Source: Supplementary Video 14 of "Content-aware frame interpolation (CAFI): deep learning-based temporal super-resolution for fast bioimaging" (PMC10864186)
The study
The authors adapt two deep learning video networks, DAIN and Zooming SlowMo (ZS), to predict missing images between acquired microscope images, in time or in depth, and compare them with classical interpolation.

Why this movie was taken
It is one of five 4D (3D + time) test datasets. Live MDCK II (dog kidney epithelial) cells expressing Gap4-mCherry, a membrane marker, shown in greyscale, were filmed by lattice light sheet microscopy (slices 100 nm apart). The recording was downsampled twofold in time and in z, then refilled. Five panels show the same field. Top: Input, Ground Truth. Bottom: bilinear interpolation (BIL), DAIN (pretrained network), ZS (fine-tuned on rotated and mirrored images of this dataset). Each panel prints a clock and a z-slice number. The first and last frames both read 00:00, at z 28 and z 0, so changes may reflect depth rather than time; the playback order is not stated. Scale bar 8 µm.

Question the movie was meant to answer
How do the images filled in by each method compare with the ground truth, in time and in depth?

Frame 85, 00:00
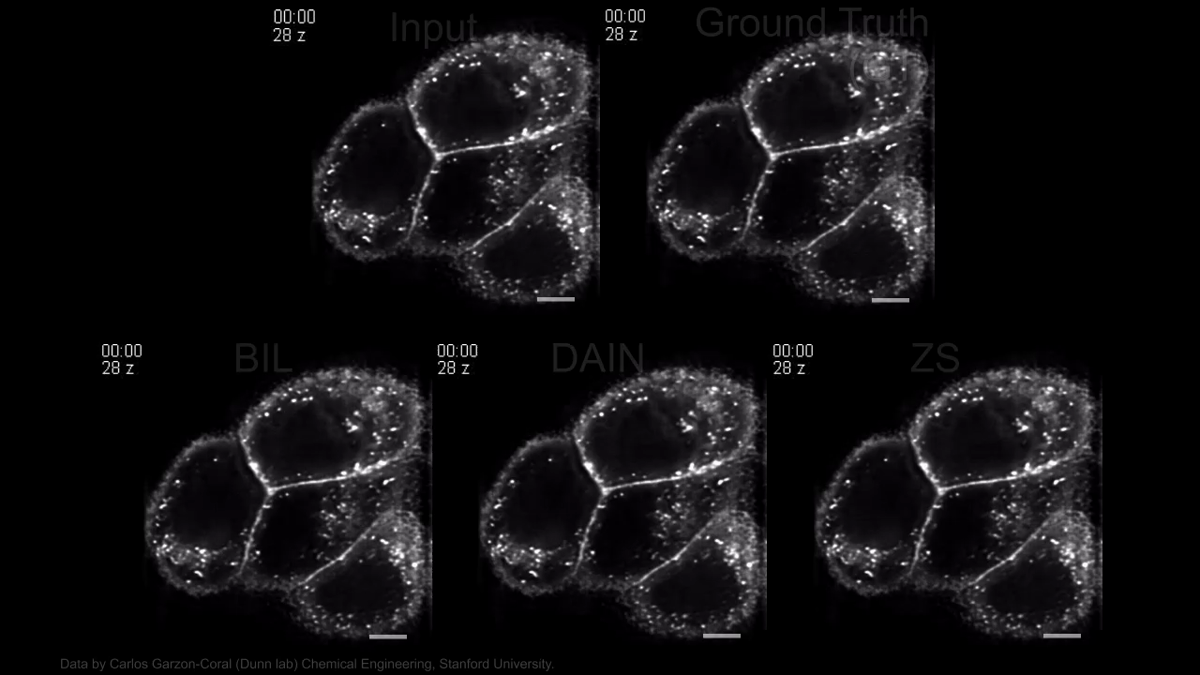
Four MDCK II kidney epithelial cells adhere in a small island, and Gap4-mCherry outlines their plasma membranes and the membrane compartments inside. In epithelia generally, cadherin-based adhesion joins neighbours along their lateral faces, actomyosin keeps those contacts under tension, and vesicles shuttle membrane between the surface, endosomes and Golgi.

At z 28 the cells are joined: the contacts are thin, continuous and nearly straight, and three of them converge at a sharp vertex. They outshine the free edges probably because two apposed membranes are cut edge-on there. The outward-facing surfaces carry a fuzzy fringe, probably microvilli or other fine protrusions. Each cell has a large dark region that excludes the marker, most likely the nucleus, with bright puncta crowded into the cytoplasm beside it. These are probably endosomes and other trafficking carriers, perhaps with Golgi, but the membrane marker alone cannot identify them.

The experiment drops alternate time points and slices and asks whether each method can restore them. Lateral contacts persist through depth and should be easy; small vesicles, which can move or span only a few 100 nm slices, are the harder test. Here all five panels show essentially the same cells, so this plane does not yet separate the methods. One frame cannot show motion.

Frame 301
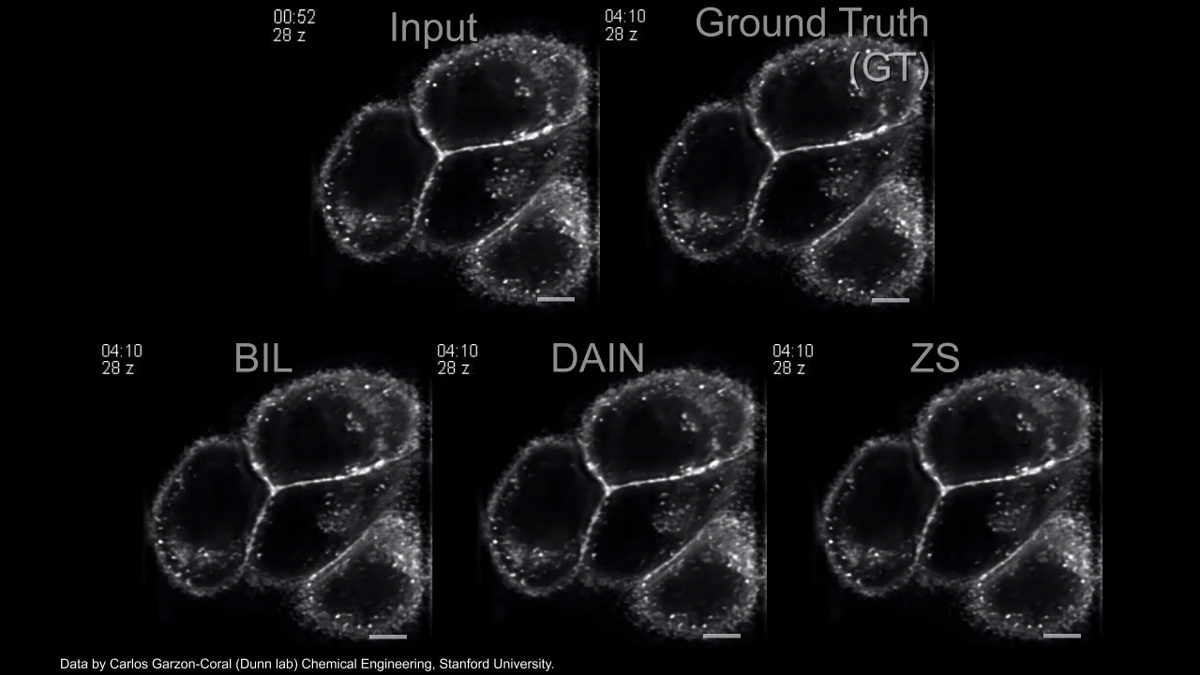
The island keeps its junctions while its membrane traffic turns over. All panels stay at z 28, so this is change in time at one plane, although cell movement or focus drift could still bring in new material. The three-way vertex and its lateral contacts persist and shift by only about half a micrometre, as expected of adhesions that outlast individual vesicles.

The puncta rearrange much faster. The row along the upper cell's dark region breaks up by about 02:00, and the cluster beside the left cell's nucleus becomes fainter. After about four minutes few puncta still sit where one sat at the start, yet their overall number stays similar, so this is exchange rather than loss. Carriers are probably moving along the cytoskeleton, fusing, or entering and leaving the thin slice. In MDCK cells, endocytic receptors enter and recycle within minutes (PMC4873671), so such exchange is plausible. In the lower-right cell the dark region shrinks slightly, perhaps because the cell tilts or shifts in height.

This is a withheld time point: Input still shows a neighbouring acquired image with the same outlines but different puncta, and its clock (00:52 against 04:10) runs on another scale, so rates are uncertain. All three methods preserve the contacts, but their puncta resemble a compromise between neighbouring time points and do not all match the ground truth.

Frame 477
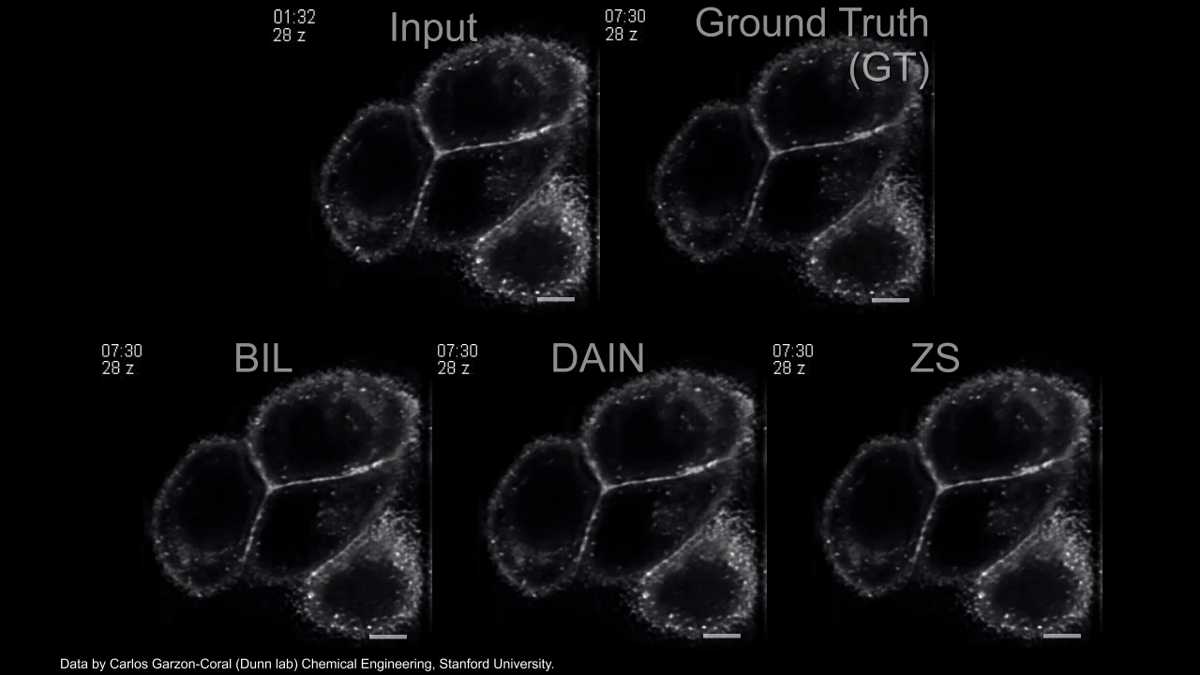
The lower-right cell's upper corner changes most, but the cell is probably being cut nearer its sloping top rather than clearly remodelling. Where it meets the middle cell, the diffuse membrane haze turns into a coarser, spiky fringe, clearest from about 07:00. The other cells shift gradually over the same minutes, which suggests that the whole island moves a few hundred nanometres relative to the focal plane. The cell may also be extending microvilli or small ruffles, which actin would support; its contact stays fairly sharp beneath the fringe, so a height shift may not explain everything.

Vesicle exchange continues. The puncta beside the upper cell's nucleus shrink and fade gradually, and the left and middle cells' perinuclear clusters thin out. The three-way vertex holds. The whole field dims by roughly a third between 04:10 and 07:30, with jumps up and down between successive images, so bleaching probably combines with unstable illumination. Relative to that dimming, the number of puncta does not fall.

The ground truth is now fainter than Input and the three reconstructions. This is a withheld image that dips below both neighbours, as another does shortly before, so interpolation could not foresee it. All three methods keep the contacts in place.

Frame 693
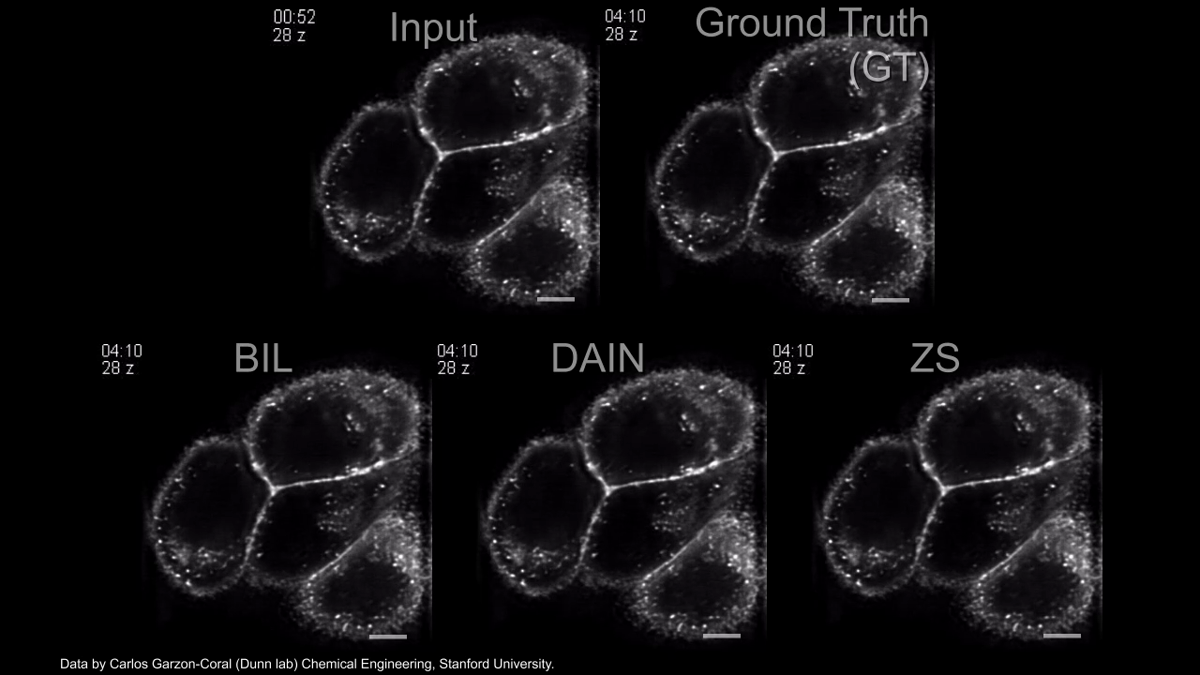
The cells are not reversing: the clock peaks at 08:00 and then runs back to 04:10 at z 28. The brightening and returning vesicles are therefore the same period replayed, not marker recovery or new traffic.

In forward time, the upper cell gradually loses the puncta beside its nucleus. They are clear at 04:10, smaller and dimmer by 05:00, and barely visible by 07:00, so they probably leave the slice as the island drifts, although carriers may also disperse or fuse. The lower-right cell's corner goes from smooth haze to a coarse fringe over the same period, which a height shift could largely explain. The three-way vertex moves less than a micrometre, so the junctions stay stable while membrane is exchanged inside.

The clocks cannot give exact rates. Input's advances about one-fifth as fast as the others', and the images change 56 times while the main clock takes 48 ten-second steps. The panels agree at 04:10 now because this is an acquired image and no test. At the withheld times, all three methods come closer to the truth than Input's nearest image does, but only by about a fifth, because puncta move too far between acquisitions. The dim ground truth near 07:30 lasted single images, so it was a brightness fluctuation rather than a biological change.

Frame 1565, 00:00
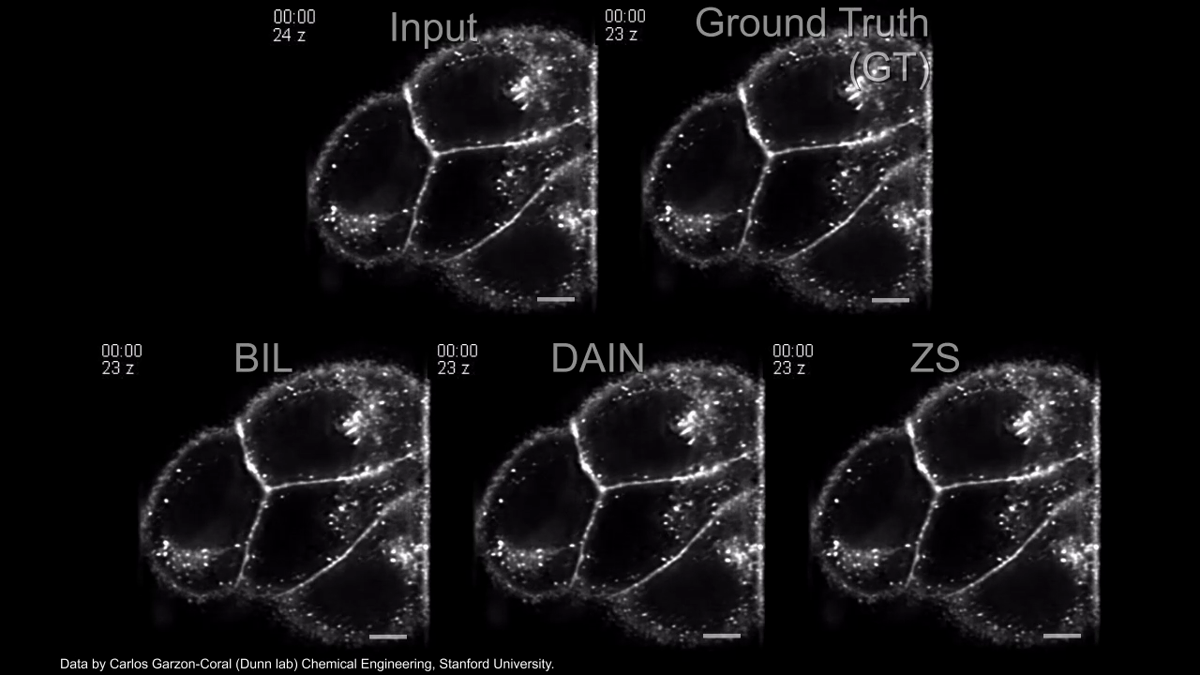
The movie has switched from time to depth: after running back to 00:00, the section climbed from z 28 to z 56, then came down through z 28 to z 23. These differences are where the cells are cut, not remodelling.

The climb shows that the cells are domes. The lower-right cell is the shortest and ends by about z 50. The contacts and three-way vertex disappear around z 46 to 48, so the free surfaces bulge above the junctions. At z 56 only the caps of the upper and left cells and a faint patch of the middle cell remain, about a third of the island's area at z 28. Their dense speckle is probably microvilli cut end-on, with carriers just beneath.

On the way, slices a little above z 28 resemble the late timed images, with fewer puncta beside the upper cell's nucleus and a coarser fringe on the lower-right cell. The island probably drifted about 0.2 to 0.3 µm relative to the plane. Below z 28, the upper cell's few puncta grow into a bright cluster of short, finger-like elements, perhaps Golgi or recycling-endosome tubules, or a small microvillus-lined lumen. The lower-right cell now shows a broad, dark, probably nuclear interior and a sharp contact with the middle cell.

At z 23 Input, labelled z 24, carries the same image as the ground truth, so this slice is acquired and no test.

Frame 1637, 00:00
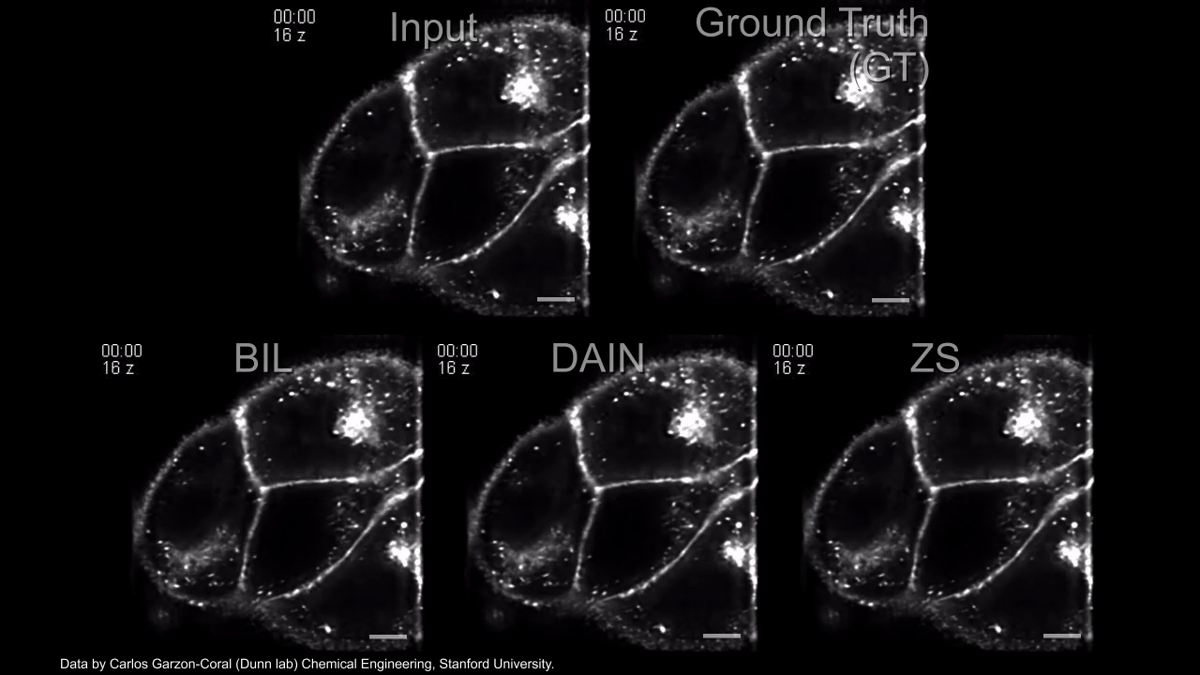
The cells are not changing with time here: the clock stays at 00:00 while the plane steps from z 23 to z 16, about 0.7 µm if each label is 100 nm. We are reading how each cell organises its membrane with depth.

In the upper cell, the finger-like elements merge into a brighter, compact perinuclear mass that more than doubles in bright area, and the lower-right cell has a similar one at the edge of the field. A single hub per cell, without a clear dark cavity, favours Golgi or recycling endosomes over a lumen, though the marker cannot settle it. In MDCK cells, common recycling endosomes form such a perinuclear cluster (PMC4873671). The left cell's discrete puncta give way to a fine haze, either denser small membranes or a sloping membrane cut at a grazing angle, while the middle cell's scattered vesicles thin out.

The left cell is broader along its upper flank and its fringe is thinner, consistent with a deeper cut nearer a spread base. The vertex persists, but contacts look thicker and more uneven, perhaps because membranes tilt or interdigitate.

Here the ground truth differs from Input, although both read z 16, so this is a withheld slice. All three methods place its contacts and hubs correctly.

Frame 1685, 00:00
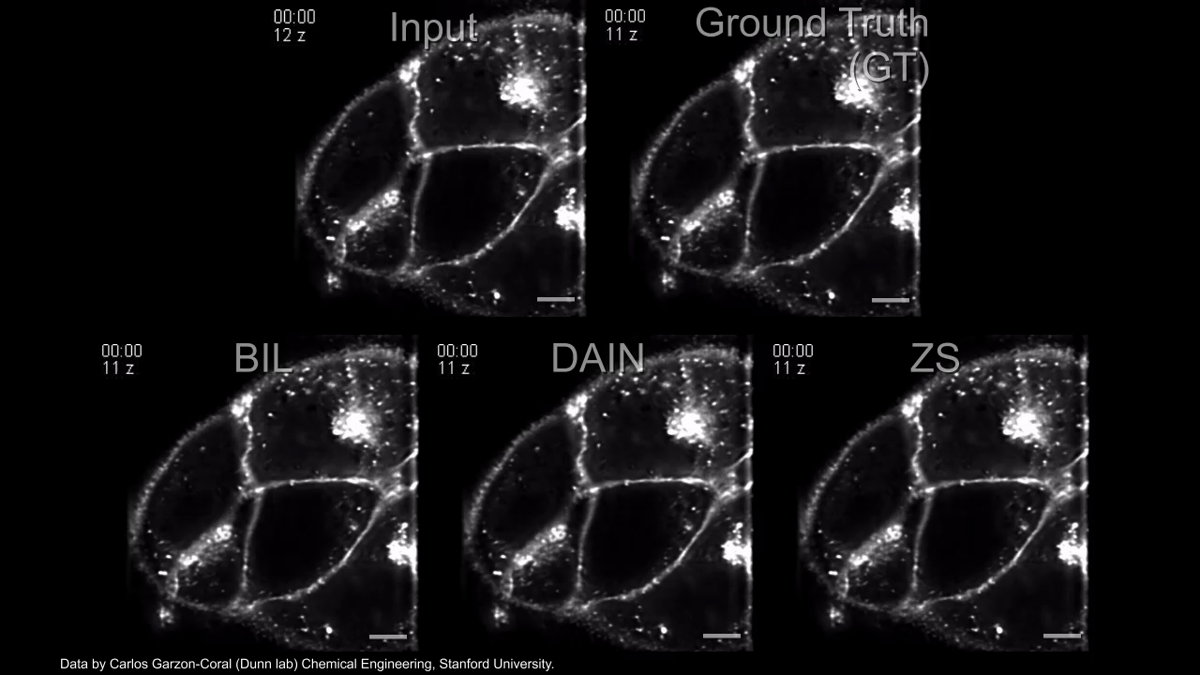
The island is still frozen at 00:00 while the section moves from z 16 to z 11, about 0.5 µm, and it reveals how the cells overlap in depth. In the left cell, the haze condenses into a bright oblique boundary that reaches toward the three-way vertex and encloses a wedge beside the middle cell. This wedge is probably a fifth cell tucked partly beneath its neighbour, which favours reading the earlier haze as a grazing cut through their sloping interface. Round puncta along the boundary could be local carriers, and an infolding of the left cell remains possible.

The middle cell closes to a corner on its far side, where its two long contacts now meet. The upper–left contact becomes wavy, probably from slack or interdigitated membrane where tension is lower. The upper cell's hub persists and broadens, as expected of an organelle spanning over a micrometre.

At z 11 Input holds the same image as the ground truth, so this slice is acquired. The withheld slices in between, such as z 12, already contain the new boundary, and all three methods reproduce it closely.

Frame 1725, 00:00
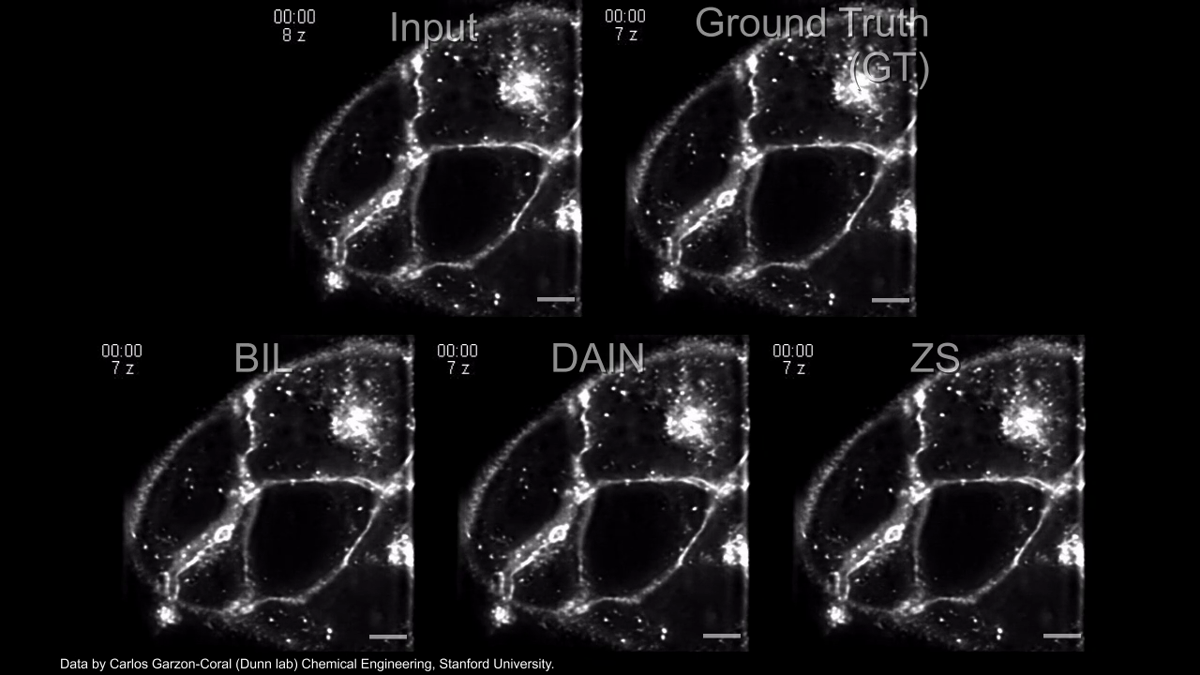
The clock stays at 00:00 while the plane steps from z 11 to z 7, about 0.4 µm, so the cells are being cut elsewhere rather than moving. The left cell's oblique boundary sharpens into a continuous contact that nearly joins the three-way vertex, with a paler band of membrane beside it. This supports a separate, partly overlapped wedge cell, although a deep fold remains possible. By about z 9, the round puncta at the boundary's upper end resolve into a hollow ring a few µm across, so they were probably grazing cuts through one structure, such as a large endosome, a looped fold or a small lumen between the cells.

The middle cell's contact with the wedge broadens and fades, probably because it slants here. The upper cell's hub keeps its size and brightness, though single elements at its rim become easier to see, as if carriers surround Golgi or recycling endosomes.

Z 7 itself is acquired, because Input shows the same image. In the withheld slices between, all three methods keep the ring and the sharpened contact.

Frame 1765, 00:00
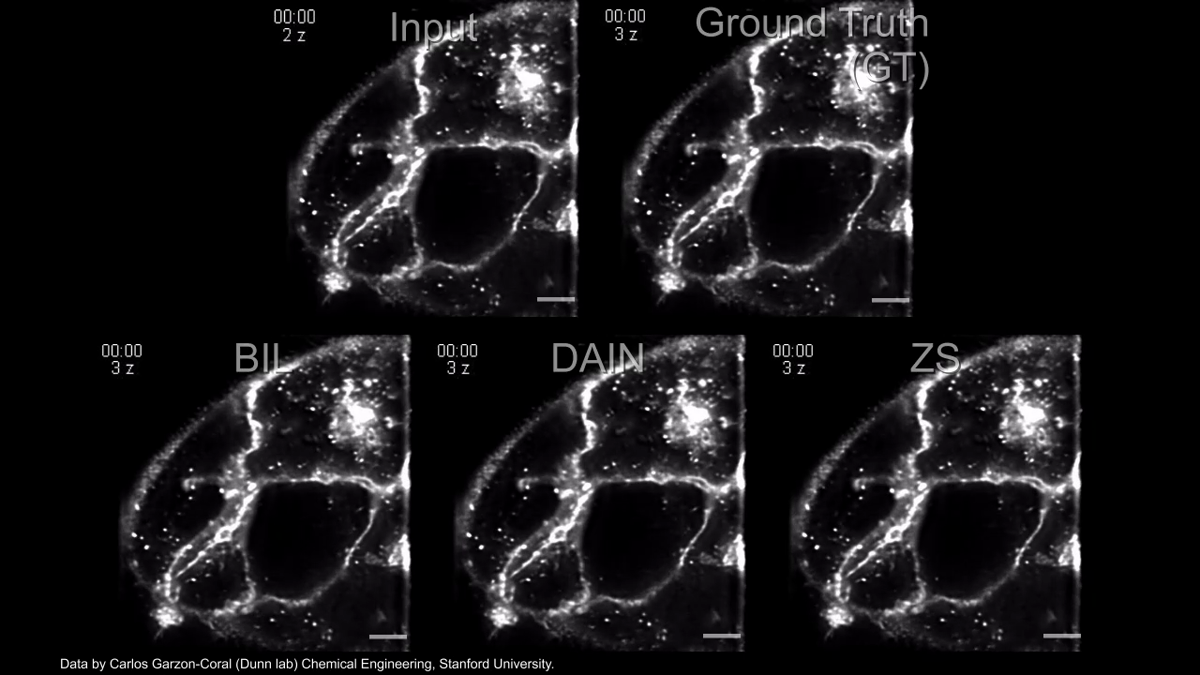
The clock is still 00:00 while the plane steps from z 7 to z 3, about 0.4 µm, so this is more of the cells' folded architecture rather than growth. From about z 6 to 5, the left cell contains a thin membrane process running inward from near the three-way vertex, several µm long and ending in a bright hooked tip by z 3. It may be a neighbour's protrusion pushed into the left cell, a fold of the shared contact, or a long membrane tubule.

The oblique boundary now reaches the vertex as paired bright strands, and the hollow ring narrows into an angular node joined to them. That favours a loop or pocket in the contact over a free endosome.

The upper cell's hub keeps a compact, bright core, now with larger puncta around it.

At z 3 Input and the ground truth hold the same image, so this slice is acquired and the agreement proves little. The withheld slices on either side are restored almost as well, probably because slices 100 nm apart share much of their signal.

